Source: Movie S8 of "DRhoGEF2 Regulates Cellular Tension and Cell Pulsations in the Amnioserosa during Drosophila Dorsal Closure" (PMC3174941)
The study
The authors film the amnioserosa, the single layer of polygonal cells covering the dorsal side of the late Drosophila embryo, during dorsal closure. They lower or raise the level of DRhoGEF2, an upstream regulator of Rho signalling, and examine cell shape, tissue mechanics and the actomyosin cytoskeleton.

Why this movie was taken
It is the reduced-function case in a set that also includes wild-type and DRhoGEF2-overexpressing embryos. The embryo is a DRhoGEF2 maternal mutant (allele l(2)04291; a paternal copy leaves reduced function), at an early stage of dorsal closure. Green is DE-Cadherin-GFP, marking cell outlines; red is Sqh-mCherry, reporting myosin II. Single panel, two colours merged, live confocal time-lapse, 5 s per frame, 0 to 800 s; a clock in seconds is printed at top left. No scale bar is shown.

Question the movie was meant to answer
In amnioserosa cells with reduced DRhoGEF2, how is myosin II distributed over time, and how do the cell outlines and areas behave over the same period?

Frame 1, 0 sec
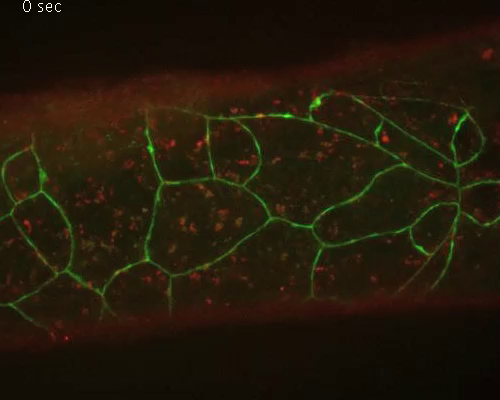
The amnioserosa is a single sheet of large, flat cells that fills the dorsal gap in the embryo and helps draw the flanking epidermis together. Its cells are joined by E-cadherin belts at their apical edges. In wild-type tissue, actomyosin repeatedly gathers into a network across the apical surface, pulls on those belts to shrink the apex, then disperses, so cell area pulses over a few minutes, with net shrinkage as closure proceeds. DRhoGEF2 loads Rho1 with GTP, which, through Rho kinase, promotes phosphorylation of the myosin light chain Sqh. This embryo tests how much of that contractile cycle survives when DRhoGEF2 is reduced.

At the start, DE-Cadherin forms continuous belts, so adhesion is intact, with local thickenings on several junctions. Cells differ greatly in apical area, and many borders bow smoothly, which suggests unevenly balanced tension or pressure between neighbours. Sqh sits in small, scattered clusters across the apices, with little along the junctions, and no cell holds a broad, connected medial network. That fits weak assembly of the contractile meshwork, although one frame could catch cells between pulses, and some puncta may be vesicles or autofluorescent granules. Whether the clusters coalesce and areas pulse needs time to show.

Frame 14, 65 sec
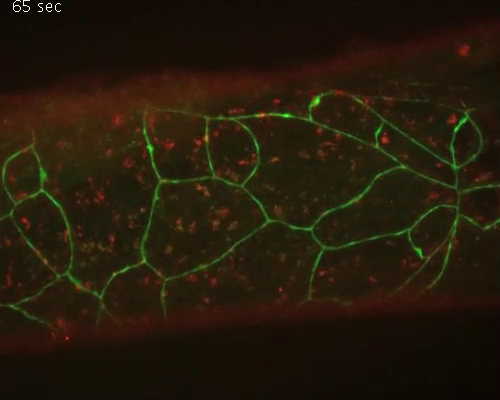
Over this first minute, the mutant amnioserosa gathers Sqh locally beside its flanks, while the large central apices build no network. In the big cell next to the small square cell, a compact Sqh focus brightens from about 15 s and peaks near 45-50 s. In a cell at the lower flank, a more diffuse patch starts to grow at about 40 s. Wild-type medial foci also assemble over tens of seconds, so some of that assembly may survive here, although a granule entering the focal plane could mimic the compact focus. Elsewhere, the small clusters stay separate and mostly near where they began; the most stable ones may be vesicles or granules.

The DE-Cadherin outlines keep their bowed shapes and neighbours. The large central cell widens by about 4% as its lower vertices slide slightly outward, while the small square cell beside it begins to lose area, by 2-3%. Opposite changes in neighbours fit give-and-take as well as active pulling. In wild-type amnioserosa, early-closure pulses last nearly 5 min (PMC4656187), so 65 s cannot yet separate lost pulsing from slow or infrequent pulsing.

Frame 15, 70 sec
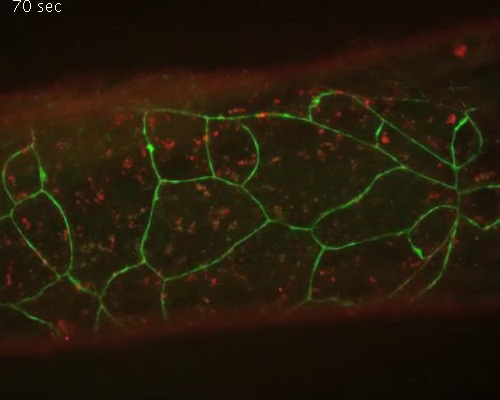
The amnioserosa does not visibly change state over these 5 s. The DE-Cadherin belts keep their bowed paths and their vertices, with no apical area change beyond about 1%. The small myosin clusters in the large cells hold nearly the same arrangement, and the diffuse Sqh patch at the lower flank stays in place. Five seconds is far too short to judge pulsing.

The compact Sqh focus beside the small square cell dims by about a third. At the same moment, a three-way junction at the tissue's flank resolves slightly farther out, and neighbouring junction ends look longer or sharper while the central belts stay put. This is probably a small shift in focus on the curved flank, so the dimming cannot be read as myosin dispersing, nor the sharper ends as junction growth.

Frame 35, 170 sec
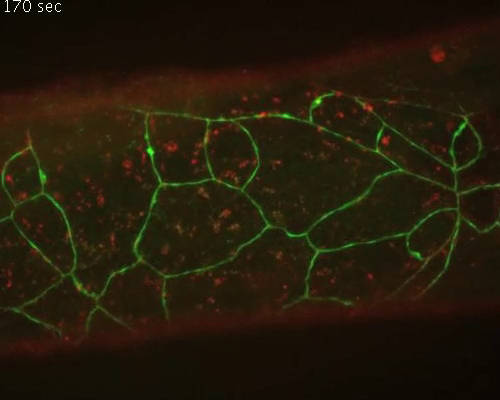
The amnioserosa cells change area slowly and out of step. The small square cell shrinks by about 5% more to a minimum near 125-130 s, then starts to recover, while the large central cell swells by about 3% and peaks near 150 s. The central cell's lower-left vertex slides outward and its long lower border bows further and starts to kink. The short junction it shares with the elongated neighbour shortens somewhat and becomes wavy. The square cell's Sqh stays in discrete clusters as it shrinks, so squeezing by its neighbours is as likely as weak pulling.

Myosin does gather elsewhere. The diffuse Sqh patch at the lower flank is strongest at about 75-100 s, spreads toward the next cell, then disperses by about 160 s while nearby belts stay sharp. Assembly and dispersal within about 2 min resembles a wild-type medial focus. From about 150 s, a faint Sqh haze begins in the large cell beneath the central cell, next to the part of the border that is kinking. A weak contraction there could buckle these belts, although passive pushing between neighbours remains possible.

Of the two large clusters beside thickened junctions, the one by the narrow end cell fades while the other persists; turnover or a change in focus could explain that.

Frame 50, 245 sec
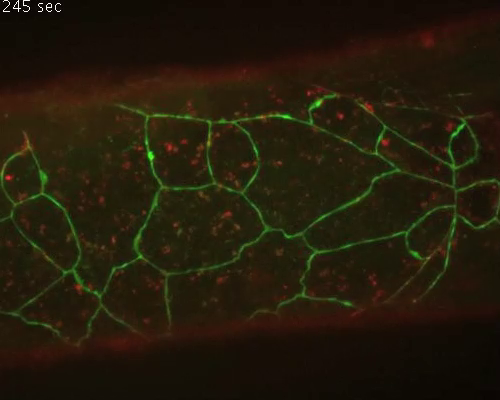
The large cell beneath the central cell assembles a medial Sqh focus and narrows around it, so tissue with reduced DRhoGEF2 can still make something like a contraction pulse. The haze there condenses into a star-shaped patch, much broader than any punctum, and stays bright at about 210-240 s. The cell narrows by about 5% between its two side junctions. The kink in the central cell's lower border deepens near the focus, the side junction turns wavy, and the short junction to the elongated neighbour crumples. A local pull on belts with spare length would produce this, although timing alone does not prove it.

The central cell loses about 6% of its area as its upper border moves inward, and the small square cell above it gains about 7%. The central cell's Sqh stays scattered, so it is probably losing area to its neighbour, not constricting itself.

Between 240 and 245 s, the focus drops to about half its brightness and the larger Sqh cluster in the square cell resolves into several spots. Junction ends lengthen along both flanks at that moment, so the focal plane has probably shifted, and neither change is secure evidence of myosin dispersal.

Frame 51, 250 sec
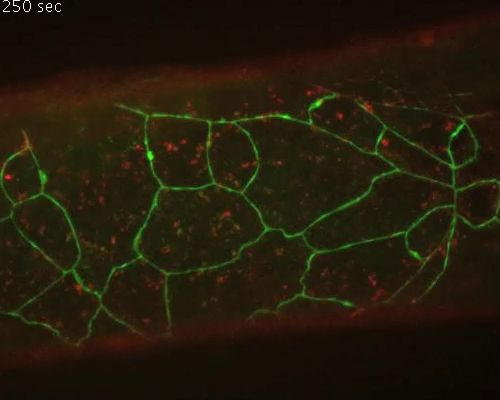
The amnioserosa's outlines hold over these 5 s. The large central cell keeps its vertices and apical area, so its several-percent loss is neither continuing at a rate visible here nor rebounding. Its Sqh clusters keep almost the same arrangement, as do the spots in the small square cell. In the large cell beneath, the remnant of the medial Sqh focus fades further; because the focal plane is still shifting, this could be dispersal or loss of focus.

The kinks in the central cell's lower border, the short junction to its elongated neighbour and the wavy junction below that neighbour all persist. They are therefore real bends in the adhesion belts, not frame-to-frame flicker, and they have not relaxed as the focus dims. In amnioserosa, ruffled junctions recoil more slowly than straight ones when cut (PMC6291457), so these bent belts probably carry little tension, although pulling by nearby medial myosin could still hold a kink in place. Five seconds adds nothing about whether areas pulse.

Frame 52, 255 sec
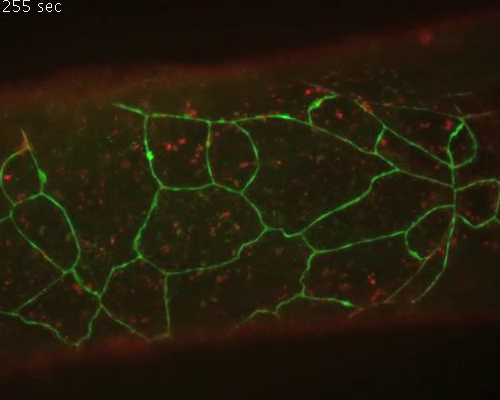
The amnioserosa again holds its state over these 5 s. The large central cell keeps its vertices and apical area, and its kinked lower border and the wavy junctions beyond it keep the same bends. Sqh clusters in the small square cell stay as separate spots with almost unchanged spacing, so the fragments of the earlier larger cluster are neither rejoining nor dispersing at a visible rate. One bright Sqh spot beside a short junction in the narrow cells near the upper flank dims, while other clusters nearby look brighter. With no movement of the adjoining junction, this could be turnover or a focus change, and it is not evidence of contraction.

Along the lower flank, DE-Cadherin now outlines the far edge of one cell and a longer stretch of a neighbouring junction. Junctions do not form across such distances in 5 s, so the focal plane has probably reached belts already present on the curved flank.

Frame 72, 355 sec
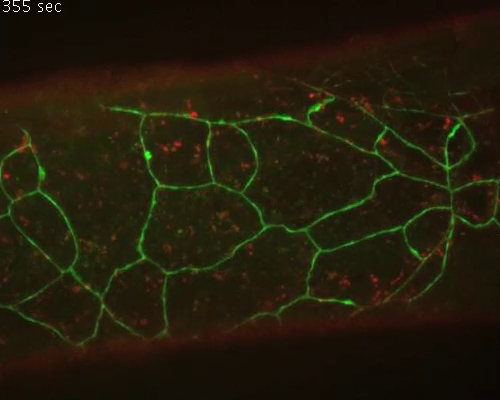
The belts around the large lower cell relax while the elongated neighbour shrinks strongly. With the medial Sqh focus no longer visible, the lower cell widens again by about 3%. The central cell's lower border eases from a kink toward a smooth arc, the wavy junction below the elongated neighbour straightens, and the short junction between the two lengthens by about a fifth and loses much of its waviness. Straightening after the focus disappears fits a local pull that has ended, and it shows that the slackness is reversible.

The elongated neighbour shortens at both ends and narrows, losing about 16% of its area. Its tip retreats from the central cell, which would also draw the adjoining junctions taut. Its apex holds only sparse Sqh puncta and no diffuse patch, so passive recoil after its earlier advance or pulling below detection could explain this.

The square cell gains about 6% while the central cell loses about 4%, so these neighbours remain out of step. The square cell's Sqh clusters persist without building a medial network, and spots near the lower flank spread apart. Sizeable area changes therefore survive reduced DRhoGEF2, often without a visible Sqh patch in the cell that shrinks.

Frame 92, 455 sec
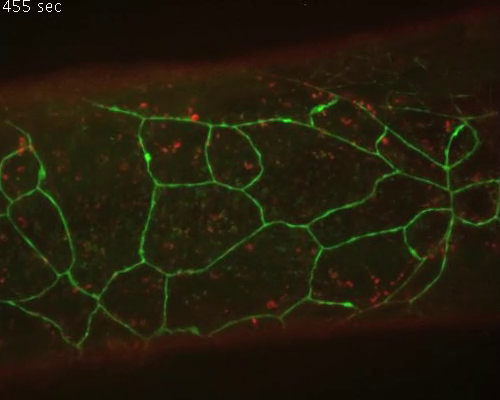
The small square cell switches from expansion to contraction. It peaks near 375 s, then loses about 9% of its area as the upper belt it shares with its rounded neighbour shifts inward. The rounded neighbour bulges into the large cell beside it, mostly after about 420 s, and roughly keeps its own area, while that large cell loses about 6%. Squeezed cells pushing out the more yielding border would explain this. The square cell's Sqh stays in the same few spots, which draw into a short row without forming a broad patch. They dim at about 385-400 s and are bright again by 455 s. The dimming begins as the focal plane shifts, so it does not show myosin leaving, and weak pulling remains possible.

The elongated neighbour stops shrinking near 400 s, about a fifth below its earlier maximum, and begins to recover. The central cell regains about 3%. The short junction between them keeps its length and stays nearly straight.

Near the lower flank, one Sqh cluster brightens with the same focal shift and then stays constant, so it probably came into focus and may be a vesicle or granule. Lower belts and a faint mesh of small cells beyond the upper flank, probably lateral epidermis, also become clearer.

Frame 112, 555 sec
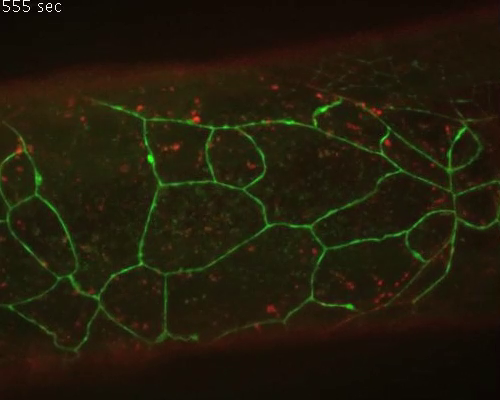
The small square cell completes a slow contraction, losing another 10% to reach a minimum near 545-555 s, about 18% below its peak. Its upper belt continues inward and its inner corner shifts. Its Sqh keeps the same short row of spots, bright during the shrinkage, so weak pulling is possible, but no broad medial patch forms and squeezing by neighbours explains the change equally well. The rounded neighbour still bulges into the large cell beside it.

The elongated neighbour recovers about 9% of its area over the same period, and the central cell gains about 3% with its Sqh scattered. Cells therefore exchange area out of phase, with no visible medial Sqh patch in any of them. The elongated cell's lower border develops fine ripples from about 505 s, while its upper border becomes less stepped. Slack appears in one belt as another evens out, consistent with shifting tension imbalances.

The lower-flank Sqh cluster has persisted for over 130 s without shrinking the large cell around it, making it a poor candidate for a transient contractile focus; a vesicle or granule is possible. The flank belts' joint shift is probably drift or focus.

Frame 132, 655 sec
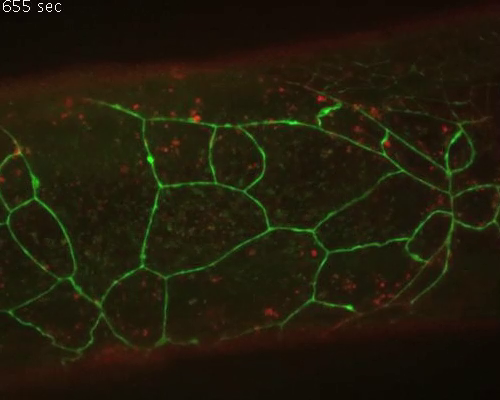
The small square cell re-expands by about 9%, so its shrinkage was a reversible area oscillation. This trough comes about 7 min after its previous one, slower than the nearly 5 min typical of early closure in wild-type amnioserosa (PMC4656187). Its upper belt loses most of the inward dip while its lower edge drifts with the central cell. The row of Sqh spots dims as the cell recovers but largely keeps its arrangement. Bright during shrinkage and dim during recovery would suit a small residual contraction, but Sqh also fades in neighbouring cells, so passive recoil, bleaching or focus is not excluded.

The elongated cell gains about 8%, mainly by widening at its far end. Its lower vertex on the small end cell moves steadily outward, shortening that cell's side border, and the end cell loses about 15%. Its upper border loses the step and becomes a smooth arc, while its lower border stays rippled. Its Sqh remains sparse, so passive give-and-take is probably enough.

The central cell stays within about 1%, and the lower-flank Sqh cluster persists. Farther along that flank, a blurred Sqh patch strengthens beside kinked belts; this could be local contraction, but it lies too close to the embryo's edge to be sure.

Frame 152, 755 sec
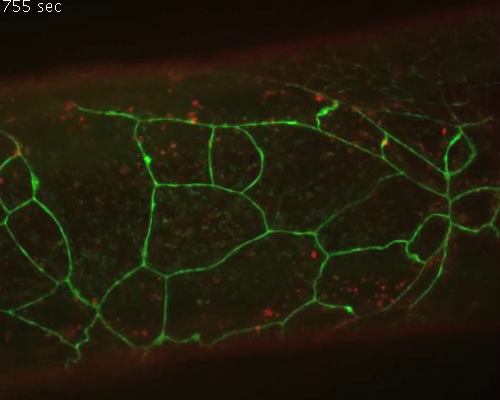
The small square cell keeps widening, by about 6% more, as its outer upper vertex moves away and its lower edge straightens. This continues the recovery from its second trough, with no new contraction. Its Sqh spots are dim and scattered and do not regather. The large central cell becomes more upright on that side and loses under 2%.

The elongated neighbour reaches a second area maximum near 690 s and then begins to lose area, while the small end cell beside it shrinks by a further 9% and levels off by about 725 s. Slack returns to belts around the elongated cell: its smooth upper border sags inward and regains a bend near its far end, and the side border below its tip becomes wavier. Its tip retreats further, and the short junction to the central cell lengthens by roughly 10%. Its Sqh is still sparse, so shifting, weak tension with passive give-and-take is probably enough.

The Sqh clusters once seen across the central cell have almost gone, leaving fine speckle, so bleaching or focus now limits detection of a weak medial network there. The lower-flank Sqh cluster persists without local constriction, strengthening the case for a vesicle or granule. The newly sharp flank belts probably reflect focus.

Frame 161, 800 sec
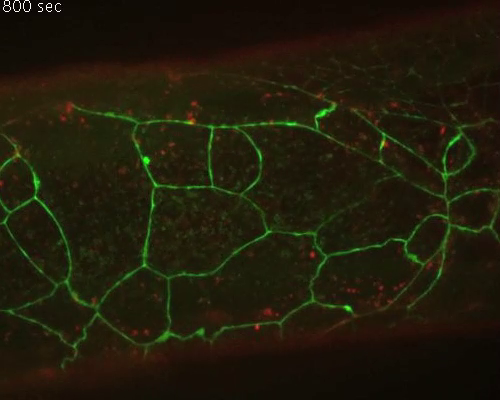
The amnioserosa ends the movie still exchanging area between cells. The elongated neighbour loses about 4%, while the square and central cells each gain about 2%. The central cell's lower border, nearly smooth at 755 s, bows outward and regains a bend near its lower vertex, mostly after about 770 s, and the belt running down from that vertex also bends. Belts that straightened earlier can thus become slack again. No medial Sqh patch appears in these central cells, and the square cell's spots do not regather.

The elongated neighbour's upper border and the central cell's right border lose DE-Cadherin signal along part of their lengths. Because the vertices hold, these belts have probably left the focal plane; adhesion loss is less likely.

Over 800 s, adhesion persists and apical areas oscillate by about 10-20% with roughly 7-8 min between like phases. Medial Sqh gathering is rare: the clearest focus formed in the large lower cell before 245 s, with a more diffuse patch at the flank before it. This fits weaker, less frequent assembly of contractile actomyosin when DRhoGEF2 is reduced, not its complete loss. A wild-type comparison is needed, and fading Sqh could hide weak late activity.

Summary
The amnioserosa helps close the dorsal gap by contracting its apices. In wild-type tissue, Rho signalling activates myosin II, which gathers into medial foci that pull on E-cadherin belts and make cell areas pulse. In this DRhoGEF2-reduced embryo, the belts stay continuous and most Sqh remains in scattered clusters, but medial gathering is not abolished. A diffuse patch grows and disperses at the lower flank (about 40-160 s). A broader focus then builds in the large cell beneath the central cell (about 150-240 s) while that cell narrows by about 5% and the belts around it kink. The focus is lost from view at 240-255 s, during a focal shift, and those belts straighten by 355 s.

The cells keep changing area, slowly and out of step. The square cell reaches minima near 125 and 545 s, with a fall of about 18% between 375 and 545 s. The central cell peaks near 150 s, falls about 10% by 350 s, then recovers partly. The elongated neighbour loses about 20% between 185 and 405 s and regains nearly all of it by 690 s. These contractions show no visible medial Sqh patch in the shrinking cell, so passive give-and-take or weak pulling is likely. Focal steps near 70, 245 and 380 s limit readings of Sqh brightness.

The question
With reduced DRhoGEF2, myosin II stays mostly in small, separate apical clusters, with little along junctions. Diffuse medial foci are rare, short-lived and mostly near the flanks. The companion wild-type movie shows many more, in most cells, next to moving belts; the same detection criteria gave several-fold more per unit time there, although the fields differ. Areas in the mutant oscillate by about 10-20%, roughly 7-8 min between like phases. The wild-type cells measured there swing by about 25-35%, with roughly 3-6 min between minima. Work on other wild-type embryos reports about 285 s in early closure (PMC4656187).

The movie therefore supports slower, shallower pulsing and sparse myosin coalescence, not absence of either. It is one embryo per genotype and few cells, and each mutant cell shows at most two cycles. Bleaching and focus reduce sensitivity to Sqh late in the movie.

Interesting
First, belts kink around the one clear Sqh focus and straighten after it is lost (170 to 355 s), yet other bends appear later with no patch in view (800 s). Belts in the wild-type movie are, if anything, wavier, often beside myosin foci, so waviness is not itself a sign of reduced DRhoGEF2. Local medial pulling on belts with spare length could explain the early kinks, with moderate confidence; laser cuts of straight and wavy belts, and ablation of a focus, would test it.

Second, dense DE-Cadherin patches persist on the same junctions throughout, including the square cell's outer border (0 to 800 s). They could be stable adhesion clusters or folded surplus membrane. Their persistence is clear and their nature is not; photobleaching recovery and a membrane marker would separate these.

Third, Sqh puncta in the central cell lose over 90% of their signal by 800 s, while a lower-flank cluster stays constant from 400 s. This could mean two populations, labile cortical myosin and stable vesicles or granules. I have low confidence, because focus shift and bleaching could produce it. Z-stacks with F-actin and endosomal markers, plus an embryo without Sqh-mCherry for autofluorescence, would test it.

